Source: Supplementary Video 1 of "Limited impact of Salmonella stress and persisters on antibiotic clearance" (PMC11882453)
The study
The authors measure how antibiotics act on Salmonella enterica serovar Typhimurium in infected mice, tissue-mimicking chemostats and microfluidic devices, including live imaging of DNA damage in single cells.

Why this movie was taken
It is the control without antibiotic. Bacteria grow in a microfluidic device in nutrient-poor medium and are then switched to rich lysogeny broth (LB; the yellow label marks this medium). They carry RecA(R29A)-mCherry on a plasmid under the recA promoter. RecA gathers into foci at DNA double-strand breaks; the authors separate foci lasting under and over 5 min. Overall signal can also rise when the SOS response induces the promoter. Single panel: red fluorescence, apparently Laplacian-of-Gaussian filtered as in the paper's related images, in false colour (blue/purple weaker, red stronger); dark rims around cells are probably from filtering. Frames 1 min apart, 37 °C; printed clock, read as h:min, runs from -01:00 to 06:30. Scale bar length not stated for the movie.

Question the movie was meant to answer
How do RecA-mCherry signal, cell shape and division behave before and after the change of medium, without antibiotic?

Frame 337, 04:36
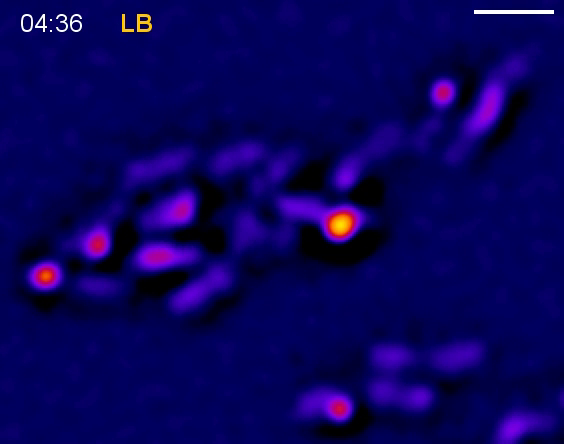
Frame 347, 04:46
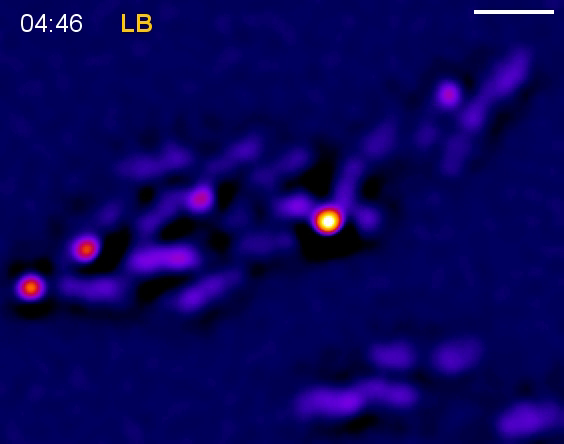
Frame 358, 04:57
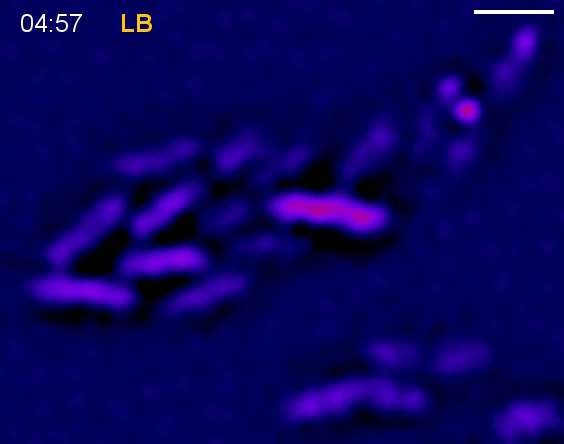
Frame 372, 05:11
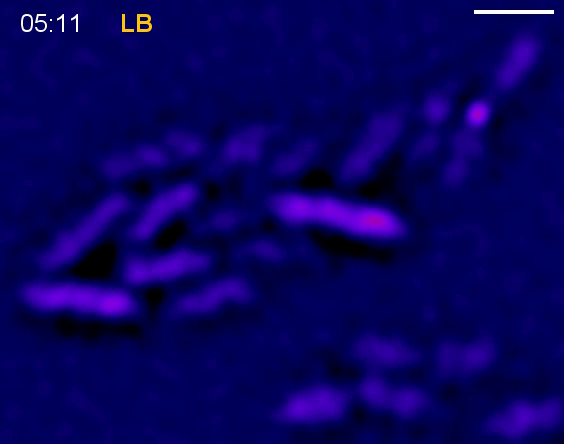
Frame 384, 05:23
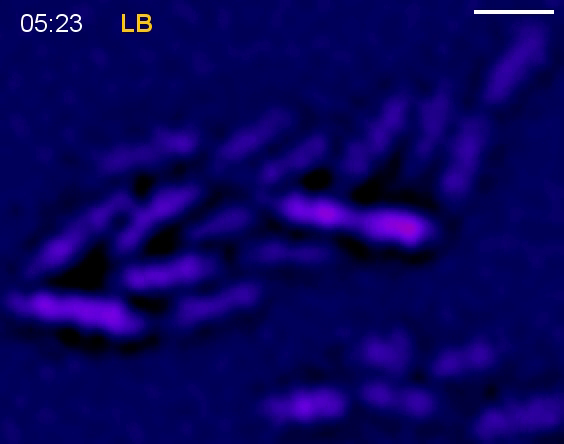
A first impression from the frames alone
Near-synchronous burst of RecA foci about 4 min after LB, mostly dissolved within half an hour, without antibiotic. Seen: RecA is diffuse until about 04:33. Foci then appear in several separate cells at 04:34-04:36, before elongation clearly quickens, and most disperse by about 04:57. They are the most intense foci of the movie, and several last over 5 min. Established: RecA assembles on ssDNA at breaks, but RecA fusions can also cluster off DNA. Inference: so fast and shared an onset points to the medium shift itself. It could reflect replication stress from a sudden restart, or an osmotic, crowding or ATP change that condenses RecA. A lifetime cutoff used to score damage would count these cells as damaged in an undamaged control.

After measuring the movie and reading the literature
Rich broth makes RecA cluster in untreated Salmonella
About four minutes after slow-growing Salmonella are switched to rich broth without any drug, their DNA-repair protein RecA gathers into bright spots at ten sites in one filmed field and mostly spreads out again within about 25 minutes; the source paper already reports this burst and reads it as brief, well-repaired DNA damage.

What could not be tested comes first: the files hold no DNA marker, no blocked-replication shift, no poor-to-poor switch and no second untreated LB movie. So the cause is open.

The observation itself is correct. Salmonella growing slowly in poor medium carry RecA spread through the cell. After rich broth arrives, without antibiotic, it gathers into bright spots. My detector found none in any frame from 03:00 to 04:33, then 3 at 04:34 rising to 10 at 04:40, and almost none after 05:00. The LB label appears at 04:30. Of ten sites, seven lit up in frames 335-337 and six had unbroken runs over 5 min; a few returned until 05:11. Repeated frames and noise do not explain it.

The same onset minute appears in the one other movie with LB, in drug-treated cells, though these already had 3-7 spots. Changing into drug in that movie gave no spots for 30 min. In Video 3 the count rose somewhat after its drug switch, but drug was present and the count there is unreliable.

In the one rod measured, the cell body dimmed as the spot grew and recovered as it dissolved. The spot lay to one side of the axis and vanished and returned within minutes. This suggests reversible gathering of existing protein. However, the spot gained more than the measured arm lost, and left-colony signal rose during the burst. Filtering can cause both, so conservation is not shown.

The reader's interpretation is partly supported: the LB shift is the trigger, and untreated cells are scored as damaged. The source paper says so itself: long-lasting foci in around 40% of cells, few SOS responses, normal division. Extended Data Fig. 1h-j appears to show this field with DSB arrows and plots the drop.

The best explanation is brief DNA stress on restart, mostly repaired (about 60%). Published repair of about 15 min and repair of endogenous ends without SOS fit. The main rival is clustering off DNA, as in known storage structures, about 30%. R29A is meant to prevent this, and storage structures dissolve on damage rather than form. An osmotic jump looks unlikely from LB at about 230 mOsm and the recipe of the poor medium.

The event is real but published. What remains is whether every spot marks a break.

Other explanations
1. RecA clusters off DNA, caused by pH, ion, energy or crowding change: about 30%, untested. For: fast shared onset, flicker, off-axis position in 1 of 1 cell measured, spots at cell ends by eye; DNA-free polar RecA storage structures are known. Against: R29A is meant to suppress them, and storage structures are present in undamaged cells and dissolve on damage.
2. Hyperosmotic upshift (a form of rival 1): about 5%. The supplement quotes LB at about 230 mOsm; the poor medium has 100 mM MES, 25 mM bicarbonate and 15 mM ammonium, so a large upshift is unlikely by estimate; not measured. The poor medium is at pH 5.5; the LB pH is not given in what I read, but ordinary LB is near neutral (established).
3. Direct pH effect on filaments: filaments reported more stable at lower pH (abstract only), which does not simply predict assembly when pH rises.
4. Imaging artefact (focus, drift, scaling): about 2%. Noise flat, and the onset repeats in Video 2.
5. New RecA made by SOS: about 2%. Spots appear within one frame while the cell body dims.
Remainder: mixed or unknown causes.

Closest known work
Nearest: PMC11882453 (opened), the same event, quantified and shown; what is left as new is only the open question whether every such spot is a break, and details from one rod. PMC6363387 (opened, passages): E. coli RecA-GFP storage structures outside the nucleoid that dissolve on damage, R28A gives fewer foci; no medium shift in what I read. PMC8443446 (opened, passages): induced-break repair in E. coli takes 15 +/- 5 min. PMC12135197 (opened, passages): endogenous DNA ends repaired without SOS induction; no upshift passage returned. Seen only as search abstracts: PMC3490807 (plating method for nutrient shock), PMC3809393 (GamGFP and spontaneous breaks), PMC4301630 (pH and RecA filaments in vitro). Seven searches returned no other report of a RecA burst on nutrient upshift.

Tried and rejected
Spot thresholds of 10-30 undercounted visible spots, so lower ones were used. The first cross-movie script gave no output and was replaced. Video 3 counts are unreliable (bright whole cells and filter edges are counted) and are not used as support. Repeated frames and background change rejected; drift judged minor despite two larger shift estimates. Osmotic upshift downgraded on medium composition only. SOS-driven synthesis rejected on speed. Spot spacing against Extended Data Fig. 1h suggests a scale bar of about 2 micrometres (inference; not used).

